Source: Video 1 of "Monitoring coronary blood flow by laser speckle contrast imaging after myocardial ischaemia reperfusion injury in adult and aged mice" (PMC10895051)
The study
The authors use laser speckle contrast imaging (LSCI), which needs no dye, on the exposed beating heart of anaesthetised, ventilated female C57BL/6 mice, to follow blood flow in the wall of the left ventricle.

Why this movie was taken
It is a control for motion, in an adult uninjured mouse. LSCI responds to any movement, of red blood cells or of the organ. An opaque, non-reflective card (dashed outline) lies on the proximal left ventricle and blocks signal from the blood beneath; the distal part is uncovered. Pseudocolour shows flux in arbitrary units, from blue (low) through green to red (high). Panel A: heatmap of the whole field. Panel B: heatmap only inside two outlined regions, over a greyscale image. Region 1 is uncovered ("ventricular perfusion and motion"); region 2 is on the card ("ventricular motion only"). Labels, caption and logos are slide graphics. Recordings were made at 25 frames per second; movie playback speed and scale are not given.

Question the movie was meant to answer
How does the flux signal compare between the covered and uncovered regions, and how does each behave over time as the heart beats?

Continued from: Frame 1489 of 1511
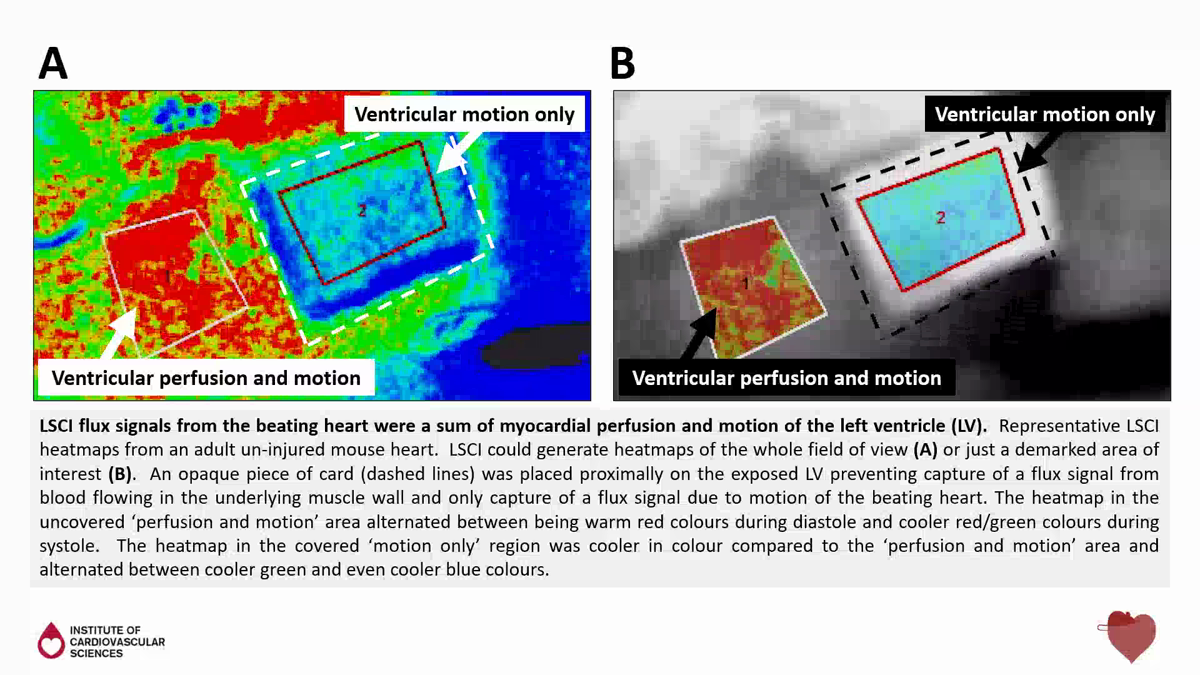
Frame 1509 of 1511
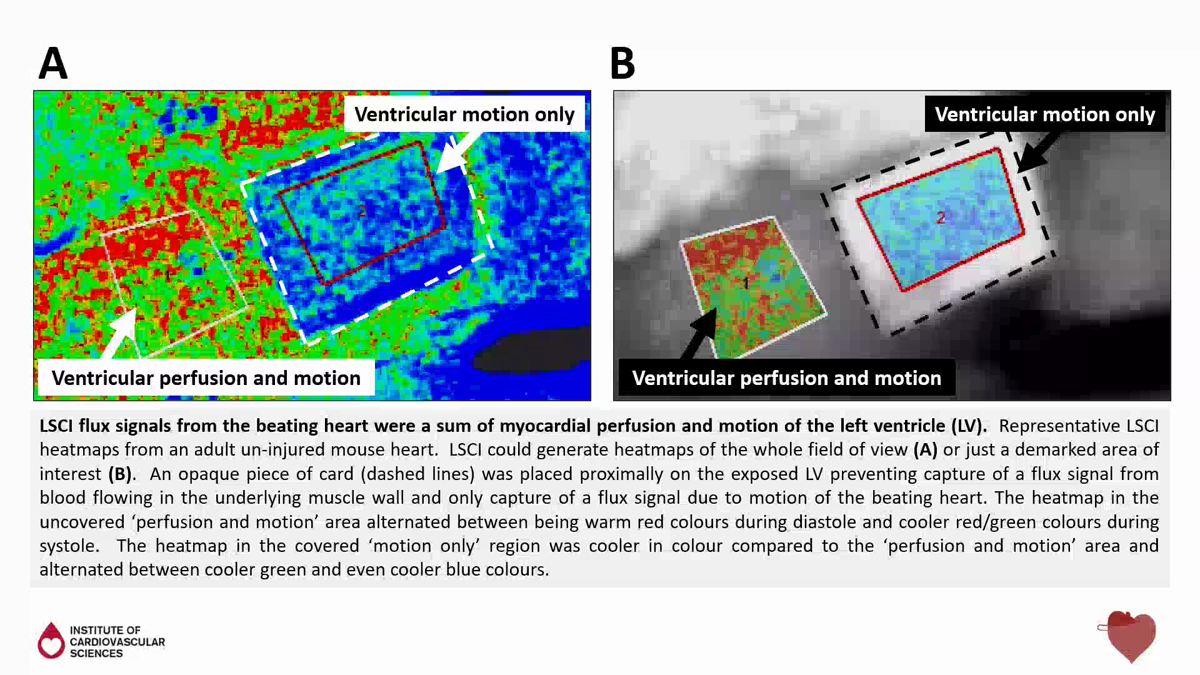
The ventricle completes about two more shared cycles before an abrupt final drop that is not a heartbeat. Motion on the card first rises to low-intermediate flux while bare muscle is high. Both then fall together, the muscle mottling on the side away from the high band, and both recover, the muscle quickly and the card to a second peak. At that peak the muscle is nearly top-of-scale and the low-flux patch facing the card has largely gone from the outline. This coupling is what common wall motion predicts, with moving red cells probably supplying much of the muscle's excess.

In the last step, muscle becomes mixed and the card low, but fine grain appears across the whole field at once, even in the still tissue beyond the card. Systole could lower flux but should not roughen everything. The image repeats the opening frame in both grain and pattern, so the movie has returned to its start, and this drop says nothing about the heart.

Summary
The left ventricle pumps blood while coronary vessels feed its own wall. In large mammals contraction squeezes those vessels, so left coronary inflow is greatest in diastole; in mice this is disputed, and flow probes on open-chest, ventilated mice put the peak in systole (PMC12949131). Laser speckle flux combines red-cell movement with wall movement; the opaque card hides blood but still moves with the wall.

Both regions cycle about every eight file frames, roughly two dozen times per 192 frames. Faster beats could be aliased in this sampling. Bare distal muscle swings between nearly top-of-scale and mottled, intermediate-to-high flux, and the card between low and low-intermediate. They mostly rise and fall together (correlation about 0.6), with no delay as long as one frame. The deepest shared troughs (near frames 928, 1195, 1249 and 1297) are brief. Averages show no lasting drift, consistent with steady superficial supply in uninjured muscle.

The final frames repeat frame 1, so the movie loops there; that drop is not a beat. Coarse grain clears over the first few frames, so the opening rise is partly image settling. Real times are unknown, since playback speed is not given.

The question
The movie answers this partly. Covered wall gives lower average flux than bare muscle in every frame sampled; only the lowest spot of the muscle's low-flux patch overlaps the card's brightest spots. Both regions pulse, nearly in step. The card's pulsing shows that motion contributes; the muscle's excess probably includes perfusion.

The movie does not show how much. Card and muscle scatter light differently, the regions may move differently, and the scale saturates: about a third of the muscle is at top of scale in its troughs and four fifths at its peaks. With no ECG, the authors' assignment of high flux to diastole cannot be checked.

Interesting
First, a band along one side border of the muscle stays high through troughs while the side away from it becomes mottled (frames 585 and 1249). It could overlie a larger superficial vessel or more mobile wall, but it is clipped at top of scale. I am confident that it recurs, but unsure why. A wider scale, vessel labelling and tracking of surface markers would separate these.

Second, a low-flux patch facing the card is plain whenever muscle flux is low and visible in only about half of high-flux frames. It shifts between the border and an inward position within a few frames (frames 1162–1255), and position is only weakly tied to flux. Sparsely vascular tissue sliding beneath the fixed outline seems likely; locally varying flow is possible. Motion-corrected imaging, then capillary staining of the same spot, would test this.

Third, muscle and card are so nearly in step that flow and motion cannot be separated by timing here; after a card peak the muscle usually falls too. Mismatches exist in both directions (frames 259, 676 and 1336) but are few. Ventilation may cause some, since this laboratory has ventilated mice at 130 breaths per minute in related work (PMC8983126); my confidence is low. ECG-gated, faster imaging with cards at both sites and ventilation briefly paused would time the motion. Brief coronary occlusion could then test the flow component, with motion tracked because ischaemia also weakens contraction.

